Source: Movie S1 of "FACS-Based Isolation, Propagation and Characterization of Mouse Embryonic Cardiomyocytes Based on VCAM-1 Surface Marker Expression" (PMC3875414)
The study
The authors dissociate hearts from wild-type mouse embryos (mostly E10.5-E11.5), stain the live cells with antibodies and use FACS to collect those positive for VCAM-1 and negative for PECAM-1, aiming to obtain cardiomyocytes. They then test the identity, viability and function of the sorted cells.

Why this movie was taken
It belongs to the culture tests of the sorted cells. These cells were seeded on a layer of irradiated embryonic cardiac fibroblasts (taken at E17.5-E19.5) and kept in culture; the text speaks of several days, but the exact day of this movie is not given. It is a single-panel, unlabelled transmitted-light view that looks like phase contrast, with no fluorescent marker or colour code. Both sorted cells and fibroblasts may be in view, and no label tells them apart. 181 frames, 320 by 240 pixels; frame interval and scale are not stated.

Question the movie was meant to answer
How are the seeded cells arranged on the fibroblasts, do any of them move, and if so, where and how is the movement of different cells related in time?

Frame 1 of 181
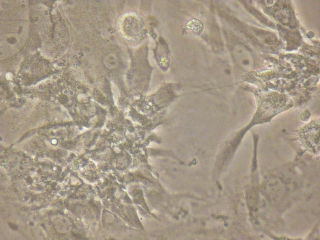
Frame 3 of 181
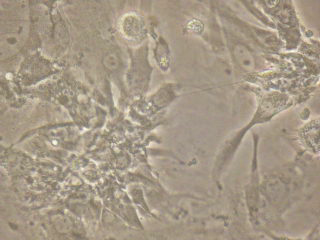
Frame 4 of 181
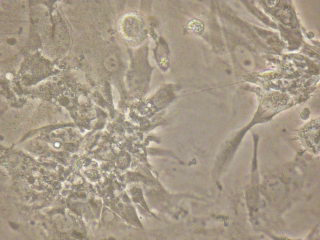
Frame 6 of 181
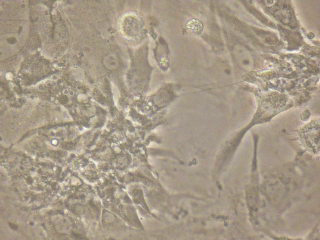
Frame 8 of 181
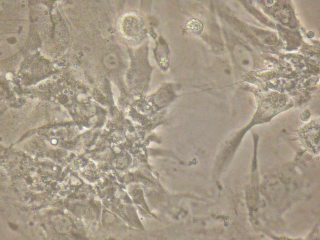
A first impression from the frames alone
The bridge is pulled straight before the large aggregate shortens, so a mechanical stimulus arrives in the right order to trigger it. In beats where a frame falls between the two onsets (frames 3, 9 and 175), the processes straighten while the aggregate's granule has barely moved; the aggregate contracts in the next frame. At rest (frames 8, 37, 181) they look slacker and paired. A stretch that precedes contraction is compatible with mechanical pacing through the strand, which the background does not raise. It is equally compatible with current through the strand, current through feeder cells, or a driver outside the field, with the straightening only a by-product. The order is seen; the causal role is inferred.

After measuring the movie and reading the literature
Strand tightens first, but its pull stops midway
In one culture the smaller group of heart cells moves first in each beat and straightens its own half of a thin strand, but the strand's middle stays put and the larger group is not visibly tugged beforehand, so this movie does not show a mechanical trigger arriving.

The tests that would settle cause, cutting or pulling the strand, blocking gap junctions and recording calcium, cannot be run on this movie. What follows is timing of motion in one pair of clusters.

Two groups of heart cells beat together in 25 of 25 beats, joined across a gap by thin crossing processes. The first reader saw the bridge straighten before the larger group shortened. The order holds in part. Folding all beats puts the smaller group 0.32 frame ahead of the aggregate's granule and the strand's right half 0.52 frame ahead. The reader's own frames 3, 9 and 175 are not the cleanest: the granule has already begun to move in them. Eight other frames, in 8 of 25 beats, show the right half moved with the granule still at rest, and none shows the reverse. Duplicate frames, drift and frozen blocks do not explain this.

The straightening is local. The right half had moved in 14 of 17 early frames. In 13 of those 14 the strand's middle and left half were still at rest and the aggregate's near cell was not drawn toward the small group; such a pull appears in 0 of 17. The left half barely moves even at peak, so the averages matter more: middle 0.00±0.01 px and left half 0.01±0.02 px while the right half moves 0.57 px. Inside the aggregate the interior starts before the near end by 0.10 frame and before the strand's attachment by 0.26, the opposite of entry at the strand.

Some results sit awkwardly. A patch at the far left edge starts before the aggregate's interior, though after the small group, so simple spread from the right is not the whole account. The near cell shows a mean early shift of +0.03 px toward the small group, near the noise. Taut strands can carry tension without sideways motion.

My reading, at 0.75, is that the leader passively straightens a slack process while excitation spreads by another route. Electrical coupling through fibroblasts, the authors' account, and a driver at or beyond the upper-right edge, where motion begins first, are both allowed; neither was recorded.

The paper reports synchrony and apparently pictures this field in Fig. 6B. Figs 3, 5, S3, S5, S6 and Table S2 add no timing between clusters. Following across fibroblasts is known (PMC3123623), as is mechanical synchrony elsewhere. What remains is a small description of one bridge, not evidence for mechanical pacing.

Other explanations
1. Same-beat mechanical trigger through the visible strand, 0.06. For: right half straightens first; pre-window near-cell mean of +0.03 px. Against: 13 of 14, 0 of 17, and attachment later than interior. Decisive tests (cut, pull) not possible here.
2. Mechanical trigger through feeder layer or substrate, 0.10. For: tissue at upper right shifts early (-0.3 px in x) and then reverses, so the method can register small early shifts (passive stretch is inference). Against: open background stays at noise level (RMS 0.57 early, 0.74 pre); published substrate pacing takes about 15 min to set in, although fast stretch responses remain possible.
3. Shared driver outside the field, within the 0.75 above. For: upper-right corner moves first, left-edge patch moves ahead of the aggregate interior. Not separable from the small group leading.
4. Two or more separate inputs to the aggregate, 0.06. For: left-edge patch. Against: constant lag, SD 0.04 frame over irregular intervals.
5. Artefact, 0.03. Against: checks.

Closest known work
Nearest: PMC3123623 (opened by passages): cardiomyocytes or networks joined by fibroblasts synchronise with delays of about 0.7-2 ms (one fibroblast) and 11 ms (two). Same: following across non-muscle cells; it also mentions stretch by neighbours. Differs: electrical recording, no strand motion.
PMC5797104 (opened by passages): theory and review of mechanical pacing by substrate deformation. Differs: slow entrainment on a gel, no strand.
PMC8313529 (opened by passages): two non-touching spheroids synchronise through a movable plate. Differs: compression device.
PMC4632504 (opened by passages): cardiomyocyte-fibroblast impedance study; no bridged clusters.
PMC8178324 (abstract only): cluster synchronisation.
Left as new: only the description that, in this one bridge, the leader's half straightens first while the middle and far half do not. The leader-follower lag is a known kind.

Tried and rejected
Single-frame straightness was too noisy and was replaced by phase averages. The first tracker failed and was replaced. Strand columns x 198-201, 213-216 and 240 jump between processes and were not used. Correction to my first submission: I had dismissed the early left-edge patch; the bootstrap shows it does start before the aggregate interior and near end, so it is now reported against a simple right-to-left account. Lag against preceding interval gave r=0.36 over 24 intervals; not interpreted, and it leaves a weak rate dependence possible. Searches for the embryonic mechanical-heartbeat paper, Thompson 2011, nanotubes and extended-distance fibroblast coupling found no bridged-cluster study nearer than those listed.

